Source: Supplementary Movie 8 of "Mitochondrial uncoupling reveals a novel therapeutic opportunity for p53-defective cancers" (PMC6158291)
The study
The authors use human HCT116 colon cancer cells with p53 (p53+/+) or without it (p53-/-) to test how p53 status affects the response to niclosamide, an anti-tapeworm drug known as a mitochondrial uncoupler. They compare it with an inactive analog, with another uncoupler (FCCP) and with the solvent DMSO.

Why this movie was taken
It belongs to a set of live recordings of cytosolic calcium. The supplement lists it as HCT116 p53+/+ cells given DMSO (0.1% in the methods), the solvent control; the main text instead cites Movies 7 and 8 for FCCP, so the treatment is not fully certain. Cells were loaded for 30 min with the dye Fluo-4 AM (green, brighter when calcium rises). Widefield, single panel, 37 °C. By the methods, the compound is added 1 min after imaging starts, with an image every 10 s, though the file has more frames than that implies. The printed clock runs from 00:00 to 10:00, apparently min:s. Scale bar 20 µm.

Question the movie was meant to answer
Does cytosolic calcium change in these cells after the addition, and if so, when and in which cells?

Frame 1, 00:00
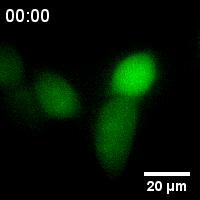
These HCT116 colon cancer cells are at baseline, before the compound is due at about 1 min, and each holds its own level of Fluo-4 signal. Epithelial cells like these generally keep free cytosolic calcium near 100 nM, roughly ten-thousandfold below the medium. ATP-driven pumps export it across the plasma membrane or load it into the endoplasmic reticulum, while mitochondria take it up through their uniporter, driven by their membrane potential. An uncoupler such as FCCP collapses that potential, so mitochondria can release calcium and buffer less of it, and falling ATP can weaken the pumps. DMSO alone should do little of this, so the response, or its absence, will also bear on the uncertain treatment.

A compact, rounded cell is by far the brightest and touches a dimmer, elongated neighbour; a separate oval cell is also moderate, and the cells beside it are fainter. Fluo-4 is not ratiometric, so the bright cell may have higher calcium, but it may equally have trapped more dye or simply be thicker, since widefield sums light through its depth. The signal fills each cell diffusely, with no local hot spot or wave front resolved. One frame cannot show whether calcium is steady, so each cell must be judged against its own starting level.

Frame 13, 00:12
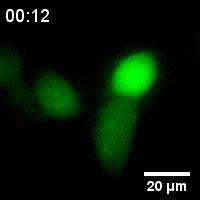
Calcium is probably rising in the compact bright cell alone, before the compound is due at about 1 min. Its Fluo-4 signal holds roughly level, perhaps slightly lower, for the first 6 s, then climbs and is clearly stronger by 10-12 s. The cell's outline barely changes, so the gain is unlikely to come from rounding up, and dye trapping should not change this fast. The brightest part now sits near the display maximum, which may hide the true size of the rise.

A rise over a few seconds, throughout the cell, would fit calcium release from the endoplasmic reticulum through IP3 receptors, possibly with entry across the plasma membrane; these frames cannot separate the two. The touching elongated cell and the separate oval cell stay near their starting levels, which argues against a shared lamp change and shows no spread across the contact. If the clock and the stated addition time are right, this is spontaneous activity, so a later rise in this cell alone would be weak evidence of a drug response.

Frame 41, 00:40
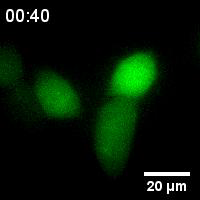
The compact cell is probably clearing the calcium it raised at about 10-12 s. Its Fluo-4 signal eases from 14 s, is about a tenth below its peak by 24 s and leaves the display maximum while the outline holds. Bleaching would not reverse, yet the signal partly recovers by 32-36 s, clearly above frame-to-frame flicker, and dips again by 40 s, so this looks like a small fluctuation around a high level. Such a rise and fall would fit brief release from the endoplasmic reticulum, followed by SERCA and plasma-membrane pumps taking calcium back.

The oval cell drifts up slightly by 14 s, then steps up by about 12% between 32 and 34 s and stays there to 40 s. In the same 2 s the touching elongated cell gains 7-8% and the compact and edge cells about 4%. A step shared by every cell points partly to focus or illumination, so only the extra gain in the oval cell is a candidate calcium rise. If the addition comes at about 1 min, all of this is still spontaneous activity, and the baseline is not flat.

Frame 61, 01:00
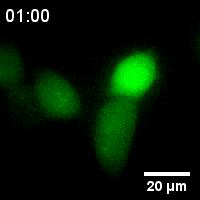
Calcium is probably rising again in the compact cell, so the clearing suggested at 40 s was only partial and brief. Its Fluo-4 signal stays near the lower level until about 48 s, then climbs from about 50 s, and by 56-60 s much of the core is at the display maximum. The rise takes several seconds and fills the cell with no resolved starting point. A repeated rise would fit IP3 receptors, which calcium first activates and then inhibits, releasing stored calcium in bouts between SERCA refilling, but two or three uneven rises do not establish an oscillation.

The oval cell moves the other way, losing the slight gain it had at 40 s, while the touching elongated cell stays nearly level. These opposite trends argue against a lamp change and keep the activity cell-specific. The compact cell's climb begins before the stated addition at 1 min, so it is best read as spontaneous unless the compound went in early.

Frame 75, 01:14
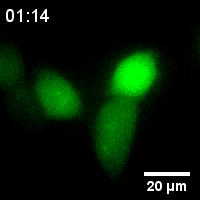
Calcium is now probably rising in the separate oval cell, the first clear start after the stated addition time. Its Fluo-4 signal leaves its base at about 64 s, gains steadily through the whole cell and is almost 40% higher by 74 s, while its outline stays the same. The elongated cell begins a smaller gain a few seconds later, about 7-10% in both halves, which is more than its flicker. The edge cell stays level, which argues against a lamp change. The compact cell stays high, but its core is at the display maximum, so a further rise there would be hidden.

A start several seconds after 1 min would suit an uncoupler, since FCCP can depolarise mitochondria and let them release calcium (in heart cells, PMC3857829). Moving medium over cultured cells also makes many cell types release ATP, which can raise calcium through purinergic receptors (PMC5610203), even with DMSO alone. The oval cell had already risen and fallen before the addition, so coincidence remains possible. Whether the rise persists or spreads will be more telling.

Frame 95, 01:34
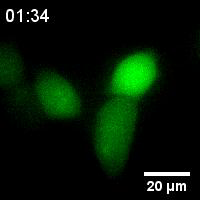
The oval cell completes a calcium transient and is now probably clearing it. Its Fluo-4 signal goes on rising to a peak at 80 s, about 55% above its level at 60 s, then falls, but at 94 s it is still some 15% above that level. The rise from 64 s and the fall so far are about equally fast, which would fit a release of stored calcium over some 15 s, then removal by SERCA and plasma-membrane pumps that still work.

The elongated cell shares the event weakly: both halves peak at 80-82 s, about 15-20% above their level at 60 s, and then ease, the near half more fully than the far half. The compact cell also brightens slightly to 80 s and declines from 82 s, its core clipped at the peak. The edge cell does not join the rise, so a lamp change is a poor explanation, although a small drop in every cell at 82-84 s may be optical.

Several cells therefore peak together about 20 s after the stated addition. ATP released by the fluid movement could link them, and so could a weak uncoupler effect. Recovery alone does not separate these, because a burst of uncoupler-released calcium may also be pumped away.

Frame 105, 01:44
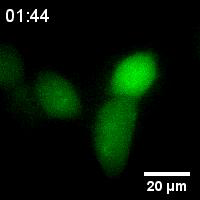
The compact and oval cells are both still clearing calcium. The compact cell's Fluo-4 signal weakens steadily by about a tenth from 94 to 104 s, and its core drops off the display maximum at about 100 s, so the decline can be followed without clipping. A fall like this would fit export and reuptake outpacing release or entry as IP3 receptors close. The oval cell falls faster, by about a fifth, passing its level of 60 s at about 100 s and ending slightly below it. Its whole transient thus lasts some 35-40 s, and the dip below base would fit pumps still running fast after the calcium load.

The elongated cell stays level, its far half keeping most of the gain it made by 80 s, and the edge cell eases slightly. The opposite behaviour of neighbouring cells makes bleaching or lamp dimming a weak explanation, and the compact cell's decline shows no sign of crossing the contact.

More than 40 s after the stated addition, the only shared event has been the brief peak near 80 s, and it was strong in one cell alone. That does not look like a uniform uncoupler effect, though a delayed response remains possible.

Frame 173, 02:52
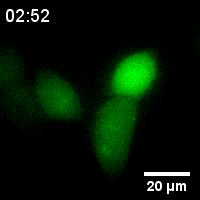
The compact cell is probably raising its calcium again, after the fall seen at 01:44 bottomed out. Its Fluo-4 signal drops a further tenth to a flat trough between about 02:06 and 02:24, below its level at 00:00, then climbs by about 17% from 02:34 to 02:52, still mostly below the display maximum. This climb takes roughly 20 s, against several seconds before, so it suits slow release or entry gradually outpacing the pumps better than an abrupt burst from stores. The outline hardly changes, so rounding is not needed to explain it.

The oval cell sinks to its lowest level at about 02:22, roughly a fifth below its level at 01:00, and recovers to about its 01:44 level by 02:36. An undershoot of this kind would fit pumps and stores overshooting after its transient. The edge cell loses about 40% by 02:46, through lower calcium, bleaching or a focus change there, and the touching elongated cell drifts down slightly and recovers.

The cells do not move together, and the compact cell fluctuated before the stated addition, so its new rise most simply continues its own activity.

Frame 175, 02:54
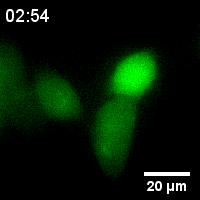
The edge cell has probably not started a calcium rise of its own; the sudden gain beside it looks like light from a source just outside the field. Fluo-4 signal there rises by about three quarters within 2 s, but as one smooth band along the cut-off side that is strongest between the edge cell and the dim body next to it, and the edge cell's margin blurs instead of standing out. A rise inside one cell should stop at that cell's margin. An unseen neighbour switching on a fast calcium rise, through IP3 receptors or plasma-membrane channels, could send out such blurred light, and so could a bright object drifting close or a local focus jump.

The compact, oval and elongated cells keep equally sharp margins, which argues against a focus jump of the whole field. The compact cell continues its climb by about 6%, while the oval and elongated cells gain only 3-5%, so a lamp change cannot explain the band. If it is a cell, it began almost two minutes after the stated addition, too late and too local for a shared uncoupler response.

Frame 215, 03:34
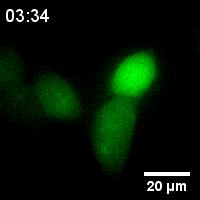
The compact cell goes through a small dip and rebound in calcium, on top of a high level. Its Fluo-4 signal peaks at about 02:56-03:00, falls by about 12% to a trough near 03:18, recovers most of it by 03:28 and is easing again at 03:34. Two swings within 40 s, with little change of outline, would fit release or entry and pumping staying closely matched and trading the lead.

The glow that appeared along the cut-off side at 02:54 peaks by 02:56, holds at a lower level to about 03:14, then fades through 03:34. It blurs the edge cell throughout, and as it goes that cell's margin sharpens again, so the fade says little about the edge cell's own calcium. A source outside the field that lasts about 20-30 s and then declines would suit a calcium transient in an unseen neighbour, but out-of-focus light is all that reaches the frame.

The oval cell loses about 15% and the elongated cell a few per cent, so slow clearance or slight bleaching is possible there. No coordinated rise appears among the cells in view more than two minutes after the stated addition.

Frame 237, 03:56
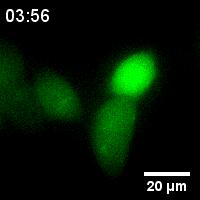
The compact cell has probably started another calcium rise, ending a short fall. Its Fluo-4 signal dips to about 03:38, recovers from about 03:42 and is about 15% higher by 03:56, with much of its core at the display maximum. A climb of about 15-20 s after a trough fits another round of store release or entry outpacing SERCA and plasma-membrane pumps, and continues the cell's pre-addition fluctuations.

Over the same seconds the glow along the cut-off side returns, again as one smooth band that blurs the edge cell's margin, so it still looks like a source just outside the field. The elongated cell's near half gains about 10%, the far half and the oval cell about 5-8%. This is a loosely shared rise. If the unseen source is a cell, a diffusible signal such as ATP could couple it to the compact cell, whose climb accompanied the glow's first appearance too. A small focus or lamp change could lift every cell a few per cent, but it would not explain the larger gains in the compact cell and at the border. Two coincidences do not establish a link, and gains this unequal do not amount to a uniform uncoupler response.

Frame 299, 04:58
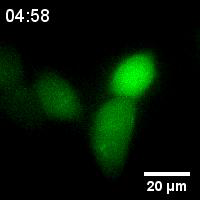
The compact cell is probably clearing calcium again while its touching elongated neighbour slowly gains some, the first clear divergence between the two. The compact cell's Fluo-4 signal stays near its peak until about 04:24, apart from a brief dip near 04:00, then eases by roughly a tenth with one short rebound near 04:44. The elongated cell's near half holds level until about 04:40 and then gains, ending about 8% up at 04:58, and the far half gains similarly, so the rise runs through most of the body.

Stray light from the compact cell would have fallen, so it cannot explain this gain. Slow entry or store leak slightly outpacing the pumps is possible. Calcium or IP3 passing through gap junctions is also conceivable, but no front crosses the contact.

The oval cell makes one small bump near 04:46-04:50 and returns. The glow along the cut-off side persists to about 04:30 and then fades, and the edge cell's margin sharpens as it goes, so that dimming is not good evidence of calcium clearance in the edge cell. Nearly four minutes after the stated addition, the cells mostly act separately, which favours DMSO without proving it.

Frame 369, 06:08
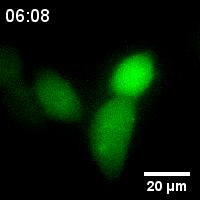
The touching elongated cell is probably still slowly gaining calcium, although the gain noted at 04:58 first paused. Its Fluo-4 signal rises a few per cent to about 05:16, holds to 05:40, then strengthens through most of the body, so that by 06:08 the near half is about 15% and the far half about 20% above 04:58. A diffuse rise over tens of seconds suits slow entry or store leak slightly exceeding pumping better than an abrupt opening of IP3 receptors. The oval cell is flat until about 05:56 and then gains some 15% by 06:08, more than its flicker, so it may be starting a slow rise of its own.

The compact cell does not simply clear: it rises by about 7% to 05:20, falls back by 05:40 and ends slightly above 04:58. Its bright body also begins to draw away from its free end. The edge cell changes little.

Focus drift could alter cells at different heights differently, but the elongated cell's margin stays equally sharp. A slow gain in two cells about five minutes after the stated addition could be a weak delayed effect of the compound, or spontaneous activity.

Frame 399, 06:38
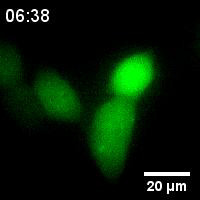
Calcium is probably rising in several cells at once, the most widely shared gain since 01:20. The compact cell's Fluo-4 signal stays near its 06:08 level until about 06:18, then climbs by 7% and puts much of the core at the display maximum by 06:38. The edge cell strengthens by about half, this time filling its own outline with no blurred glow, so the change belongs to that cell. Both halves of the elongated cell gain about 10%, and the oval cell, after a short pause, about 8%, extending the slow rise it began near 05:56.

Gains that differ this much, from under a tenth to a half, are hard to blame on the lamp alone, though clipping hides the true size in the compact cell and focus may contribute. A diffusible signal such as ATP acting on purinergic receptors could loosely couple cells that do not touch, and release or entry in each cell would then outpace SERCA and plasma-membrane pumps. Chance overlap of independent fluctuations is equally possible.

More than five minutes after the stated addition, a gradual and modest rise like this is not the prompt burst expected of a strong uncoupler, but a slow effect of the compound cannot be ruled out.

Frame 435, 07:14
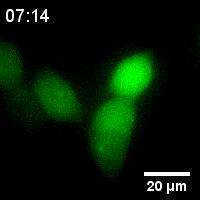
The elongated body's two halves now go separate ways: the half touching the compact cell keeps its calcium, while the far half loses it. Both still gain after 06:38, the far half peaking at about 06:48 and the near half at about 06:54. The far half's Fluo-4 signal then falls by almost a third by 07:14, while the near half stays within a few per cent of its peak. The fall stops at mid-cell over some 5 µm. A perfectly straight edge within that zone lies on the video's compression grid, but the difference between the halves does not depend on it.

Calcium and mobile dye usually even out across one cytoplasm within seconds, so an unequal fall over tens of seconds suggests a barrier. My single "elongated cell" is therefore more likely two abutting or overlapping cells, only one of which is clearing calcium. A nucleus in the bright half is the alternative, but calcium passes nuclear pores freely and nuclear and cytosolic levels matched in HeLa cells (PMC8467696).

The compact cell stays near its peak until about 06:54, then eases, while the edge cell goes on rising. The oval cell dips by about a tenth and recovers. These opposite trends weaken the shared rise suggested at 06:38.

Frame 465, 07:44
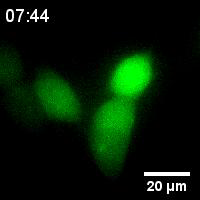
The edge cell is clearing the calcium it gained, while the compact cell starts another rise. The edge cell's Fluo-4 signal peaks at about 07:18 and falls by almost half by 07:34, within its own outline, then stays low. Release closing while SERCA and plasma-membrane pumps continue would fit a fall over some 15 s. The compact cell recovers gradually from its trough at 07:14, and more of its core reaches the display maximum by 07:34-07:44, probably as release or entry again outpaces removal.

The elongated body's halves remain unequal. The near half gains a little to about 07:36, while the far half reaches a low near 07:28 and then recovers by about 10%, and the near half is still some 60% brighter at 07:44. The sharp line between them comes and goes with video compression, but the difference itself persists, which keeps the two-cell reading alive.

The oval cell dips by about a tenth near 07:30, then gains about 20% by 07:44, continuing its slow upward drift. More than six minutes after the stated addition, cells still move in opposite directions, which fits independent activity better than a shared uncoupler response.

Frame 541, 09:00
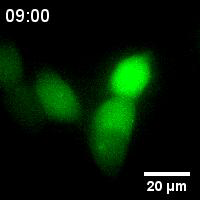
The half of the elongated body touching the compact cell has probably raised its calcium again, after an earlier loss. Its Fluo-4 signal falls by about 15% to a low near 08:38, then climbs by about a quarter in 20 s to 08:58. The far half follows its own course: it gains to about 08:00, holds to about 08:26 and then loses some 15% by 08:44, just as the near half begins to climb. The halves come closest at about 08:00-08:30, but the near half stays at least 30% brighter.

Opposite changes across a mid-cell zone that stays in place favour two abutting cells, each setting its own balance of release, entry and pumping. One cytoplasm with a nucleus in the near half is harder to reconcile with this, because calcium moves freely through nuclear pores (PMC8467696).

The edge cell also makes a second rise, gaining slowly from about 08:15 and quickly after 08:34 to a peak near 08:44, then easing by 09:00. The oval cell continues its drift to about 08:22, dips and levels off. The compact cell stays high with its core at the display maximum, hiding small changes. Eight minutes after the stated addition, activity remains patchy and differs between neighbours.

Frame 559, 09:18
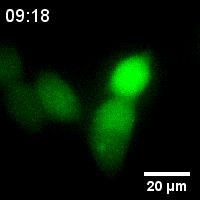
The oval cell abruptly loses calcium, ending a slow climb it had followed since about 06:00. Its Fluo-4 signal holds until about 09:12, then falls by about a fifth through the whole cell by 09:18 while its outline stays put. A fall this quick after a long elevation would fit entry or release shutting off, with SERCA and plasma-membrane pumps already running fast.

The dim body between the edge and oval cells does the opposite: it gains about half its signal from about 09:00 to 09:12, then eases slightly. The gain fills a rounded outline of its own, so I now read this body as a separate cell and not as the edge cell's flank. It reaches its peak just as the oval cell starts to fall, which stray light from the oval cell cannot explain.

The edge cell dims by about a fifth, and the near half of the elongated body loses about a tenth of its 09:00 level while the far half holds, so they become less unequal. The compact cell stays at the display maximum. Opposite changes in touching or neighbouring cells argue against lamp dimming or bleaching, and against a sustained shared effect of the compound.

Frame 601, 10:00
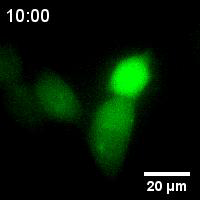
The half of the elongated body touching the compact cell is probably clearing the calcium it had gained by 09:00. Its Fluo-4 signal holds or slightly strengthens until about 09:32, then falls by about 15% to 09:50 and levels off, while the far half stays level. A fall over some 20 s fits pumps outpacing release or entry as a modest rise ends. At 10:00 the near half is still more than half again as bright as at 00:00.

The oval cell falls a little further to about 09:26 and then stays low, back near its level at 00:00, and the dim cell beside it loses most of its gain by about 09:30. The edge cell also fades, so bleaching or focus drift may contribute to these losses. The compact cell stays at the display maximum, which hides any small change.

Nine minutes after the stated addition, only the brief peak near 01:20 followed it closely, and it was strong in the oval cell alone. The later rises were slow, unequal and mostly out of step, and the compact cell fluctuated beforehand. This suits DMSO with spontaneous activity, but with so few cells, and one clipped, a weak or slow uncoupler effect cannot be excluded.

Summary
HCT116 cells keep cytosolic calcium low by pumping it out or into the endoplasmic reticulum, with mitochondria as a further buffer. Here, Fluo-4 suggests that each cell shifts this balance largely on its own. The compact cell brightened by 00:12 and again by 01:00, before or at the stated addition, sank below its start by about 02:10, climbed again by 02:56, and then fluctuated around a rising level, clipped from about 07:40. The oval cell made one transient from 01:04 to 01:40, peaking about 55% up at 01:20, drifted up slowly from about 06:00 and dropped abruptly at 09:12-09:18 to its starting level. The elongated body gained slowly from about 03:40. Its far half peaked at 06:48 and then lost most of the gain, while its near half nearly doubled, peaking last at 08:58, and stayed about half above its start. The edge cell rose twice, peaking near 07:18 and 08:44. A glow beside it at 02:54-03:20 and 03:45-04:50 came from outside its outline. Release or entry competing with SERCA and plasma-membrane pumps would explain the cellular changes, but the movie shows neither the calcium source nor mitochondrial state.

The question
Calcium probably changes after the addition, but without a strong common burst. The oval cell responds promptly, from 01:04, and the elongated body peaks with it at 01:20, only 15-20% up; the edge cell does not join, and the compact cell was already high. In the paper's recording labelled FCCP in the same cell type (Movie 7), the cells measured brighten together from about 01:04, peak at 1.3-2.2 times baseline by 01:40-02:10, and are back at or below it by 05:00. An uncoupler burst there is shared and transient, so recovery alone does not argue against FCCP; it is the lack of a strong shared rise that makes this movie fit DMSO. Strong single-cell activity does not contradict that label: in the p53-/- DMSO recording (Movie 4) one cell reached the display maximum before 1 min and another peaked at 02:48. The later slow gains, above all in the near half, have no clear cause, so a weak or slow effect of the compound remains possible. Few cells, clipping, some shared optical steps (00:34), a non-ratiometric dye and no visible addition mark limit the answer. Fluo-4 loading can itself induce calcium spikes, as shown in rat neurons (PMC2835761).

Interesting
The compact cell draws back from its free end: from about 04:00 its bright body moves some 2 µm toward its neighbour, leaving a faint tip, and by 10:00 it covers about a tenth less area than at 01:00. Earlier rises and falls in calcium came without this, so retraction does not follow each rise. Calcium could be driving slow actomyosin contraction, or rounding could be thickening the cell and raising its signal. The shape change is fairly certain, its cause is not. A ratiometric dye or a calcium-insensitive volume dye, with blebbistatin or BAPTA-AM, would separate these.

The elongated body's halves change in opposite directions (06:54-07:14, 08:38-08:58) across a zone about 5 µm wide; only the straight line in it is a compression edge. Two abutting cells with separate calcium control is the better reading, because nuclear and cytosolic calcium normally equilibrate (PMC8467696). Membrane and nuclear dyes with confocal stacks of the uncompressed data would decide.

The glow at the cut-off side brightens twice as the compact cell climbs (02:52, 03:45). It may be an unseen neighbour with a calcium transient, perhaps coupled by ATP, or a drifting object or focus change; confidence is low. A wider field, with apyrase to remove ATP, would test this.

A small bright spot sits in the far half from 00:00 to 10:00. It may be dye trapped in an organelle or a calcium-rich compartment. Organelle co-labelling, then digitonin to release cytosolic dye, would test trapping.

